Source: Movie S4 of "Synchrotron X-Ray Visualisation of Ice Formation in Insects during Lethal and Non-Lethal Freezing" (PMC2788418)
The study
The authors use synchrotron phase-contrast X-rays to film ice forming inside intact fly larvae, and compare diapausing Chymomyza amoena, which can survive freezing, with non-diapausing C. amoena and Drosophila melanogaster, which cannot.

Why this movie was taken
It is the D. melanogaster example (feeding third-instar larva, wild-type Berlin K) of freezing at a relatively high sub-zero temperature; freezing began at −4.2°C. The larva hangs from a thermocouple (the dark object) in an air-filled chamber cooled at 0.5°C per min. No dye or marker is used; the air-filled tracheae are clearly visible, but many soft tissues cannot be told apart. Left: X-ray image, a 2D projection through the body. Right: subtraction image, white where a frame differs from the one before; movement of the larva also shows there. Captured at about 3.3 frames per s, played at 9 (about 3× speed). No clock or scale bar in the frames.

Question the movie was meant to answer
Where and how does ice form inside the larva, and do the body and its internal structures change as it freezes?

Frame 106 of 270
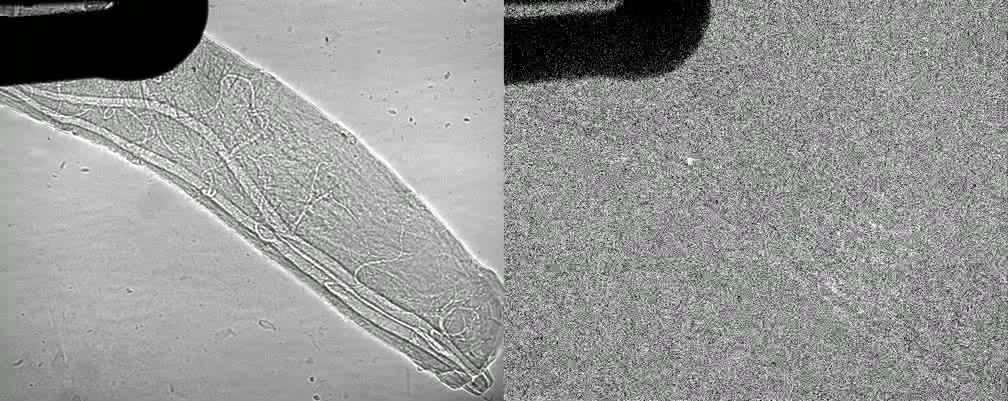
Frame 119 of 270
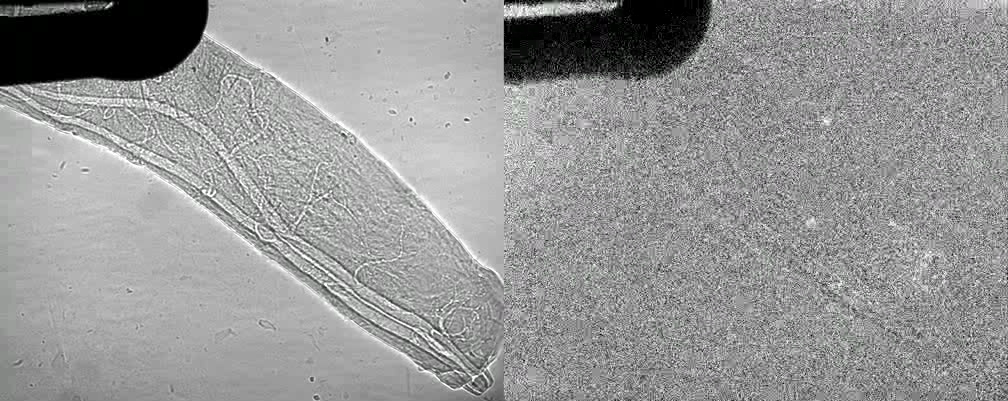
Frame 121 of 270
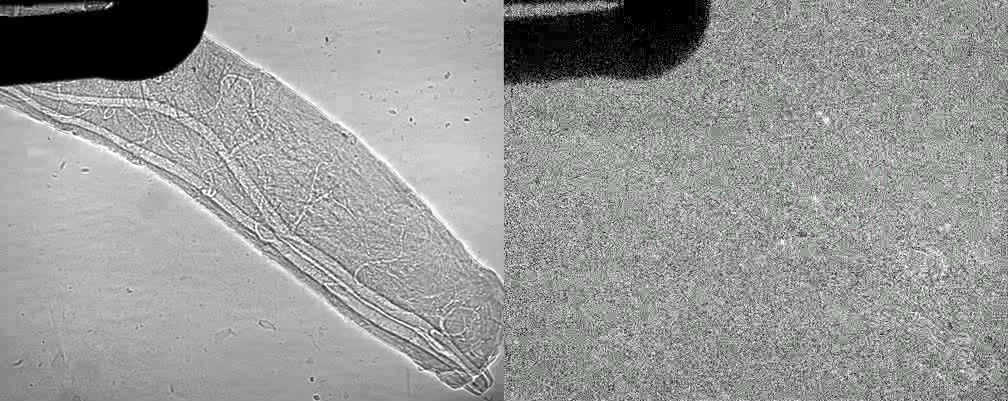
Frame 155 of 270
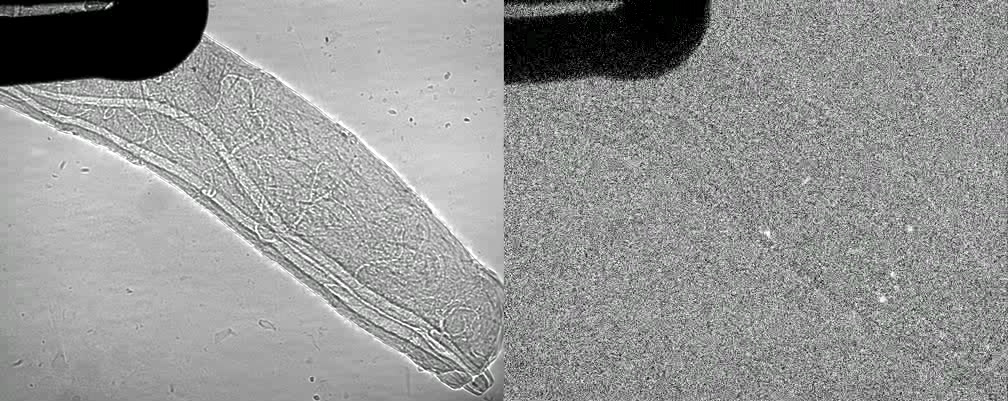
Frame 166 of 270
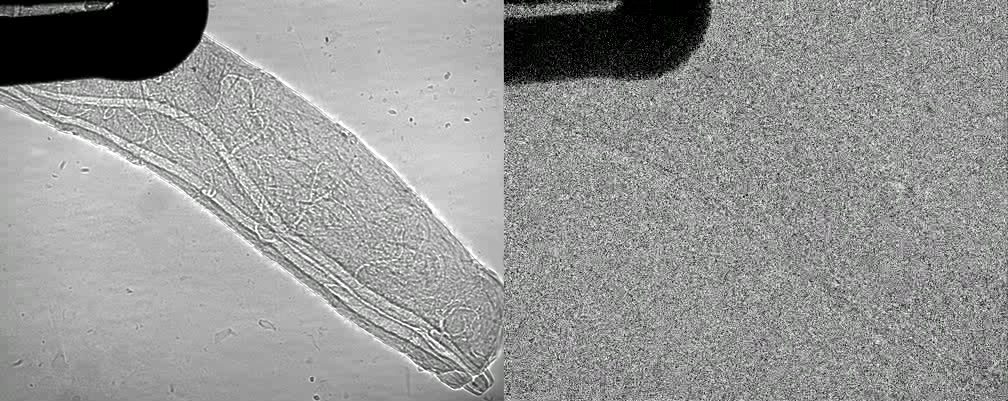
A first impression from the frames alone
New fine bright branched or beaded texture appears where tracheae are fine; could air be entering tracheoles?. Seen: in the early frames the mid-body holds a simple forked trachea. From about frame 93, and clearly by 155-270, the same area holds a denser, beaded, branching bright texture that persists, and many late spots fall in or near this tissue. The notes read this only as branches becoming masked. Established: phase contrast makes air-water edges bright, and in insects raised osmotic pressure outside tracheoles can withdraw their fluid so that air advances. Inference: ice growth concentrates the remaining haemolymph, which could draw fluid from tracheoles and let air in abruptly, each entry giving a short local flash. Gas coming out of solution as ice rejects it, or crystals alone, could look the same.

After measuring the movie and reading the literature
Grainy texture is ice, not air in tubes
As a fly larva freezes, a fine grainy pattern spreads through its body without gathering around its visible air tubes, as expected of ordinary ice crystals rather than air entering fine tubes.

First, what could not be tested: nothing here identifies a single grain as ice or a single flash as a freezing compartment, and single tracheoles are below the image resolution. The claim is about position and timing in this larva, with partial checks in three other movies.

The first reader asked whether the beaded, branching texture around thin tracheae means that air enters tracheoles as freezing draws out their fluid.

A new persistent texture is real. It begins soon after freezing starts, well before frame 93, and moves from the thermocouple end to the rear across 5 of 5 body bins. The left panel is heavily compressed, with refreshes about every 24 frames, so some steps are codec steps.

The texture does not follow tracheae. After correcting the bend, the added contrast is flat with distance from traced tracheae (26.6 on them, 28.9 beyond 18 px). Its line content is close to random texture of the same power, but not identical: 52 of 7,686 pixels form streaks above the random limit, perhaps ice spicules. Of 16 traced branches, 11 keep at least 75% of their contrast under the grain, and 2 lose more than half; five were too faint to judge. Beading is what crystal grain crossing a branch would give.

Nor do the flashes gather at tracheae. Of 115, 60 lie in registered soft tissue, and none of three tracings shows an excess; neither does the whole body, with 93 flashes. At branch tips, where air should enter, one of three tracings leans positive (75% against 65%, p=0.056) and two do not. Movies S2 (185 flashes) and S3 (72) show no excess. The test has 59-93% power if 30% of flashes lay on visible tracheae, so a smaller share would be missed.

S2 and S3, frozen slowly at high temperature, develop the same grain. S7, frozen at -21.6 °C, gains only faint grain despite many fine tracheae. That fits crystal size as the cause but is weak evidence: its 25 frames were not registered, and contrast there rose more close to tracheae than far away.

The source paper already reports this. Figure 3 shows this larva with the grain labelled ice; Figure 5 reads the spots as compartments freezing and names this movie. The authors say the spots are not confined to one part of the body. The nearest opened analogue of air entry is freezing cavitation in walnut xylem.

Conclusion: ordinary ice explains the texture, about 93% likely. Air entry as the main cause is about 3%; a minority contribution is not excluded.

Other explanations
1. Air entering tracheoles emptied by concentrated haemolymph (about 3% as main cause of the texture or flashes). For: freezing concentrates body fluid and tracheole fluid can move osmotically (established physiology, no paper opened); loosest tip test 0.75 against 0.65 (p=0.056). Against: flat texture gain; 0 of 3 trachea-distance tests and 0 of 3 tip tests significant here; 0 of 2 other movies enriched. Limits: at about 3.9 µm/px (my estimate from the Fig. 3 bar) single tracheoles are not resolved, and power is 0.59-0.93 for 30% or 0.36-0.59 for 20% of flashes on visible tracheae, so a minority would be missed.
2. Gas bubbles rejected by growing ice (about 4% as a main contributor). For: known in freezing plant xylem. Against: no bright-skewed texture (skew 0.14) and soft-tissue brightness relative to background unchanged (170.2/192.1, then 171.1/193.1). Weak evidence: tiny bubbles would not shift the mean.
3. Collapse or flooding of some thin branches (about 15%; would not explain the texture). For: 2 of 16 segments lose over half their contrast. Against: breakup by texture or residual misregistration gives the same loss.
4. Video compression (about 3% as sole cause; certain contributor to step-like timing). Against: the grain is in the published Fig. 3 stills and follows freezing.

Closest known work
PMC2788418 (source, opened): same larva, the grain labelled ice, the spots read as compartments freezing. Left as new is only the negative position test of texture and flashes against tracheae. PMC4737071 (opened, passages): in freezing walnut stems, acoustic signals of cavitation occur on freezing and visible embolism on thawing; an analogue in plants, not tracheae. PMC10880108 (opened, word search): extracellular freezing in C. costata and mitochondrial damage; no tracheal passage returned. PMC7012908 (search summary only): sound drives gas bubbles from mosquito larval tracheae; different cause. Seven searches found no paper testing tracheole air entry during freezing.

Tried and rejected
Before/after left-panel patches around flashes: unsafe, because the codec holds most blocks between refreshes. They showed no mean brightening (42% up, against 54% in the null) and more local contrast increase (66% against 49%); not used. First flash detector on S2 and S3 found 0 events; replaced by one finding 185 and 72. Tracheal tracing depends on threshold, so three are reported. A curved arc near the posterior branch (about x 400-440, y 230-300, from f152) might be an ice-outlined organ such as gut; unproven, and not seen to join a trachea. Thin-branch loss not promoted: 2 of 16 and overlapping the null.

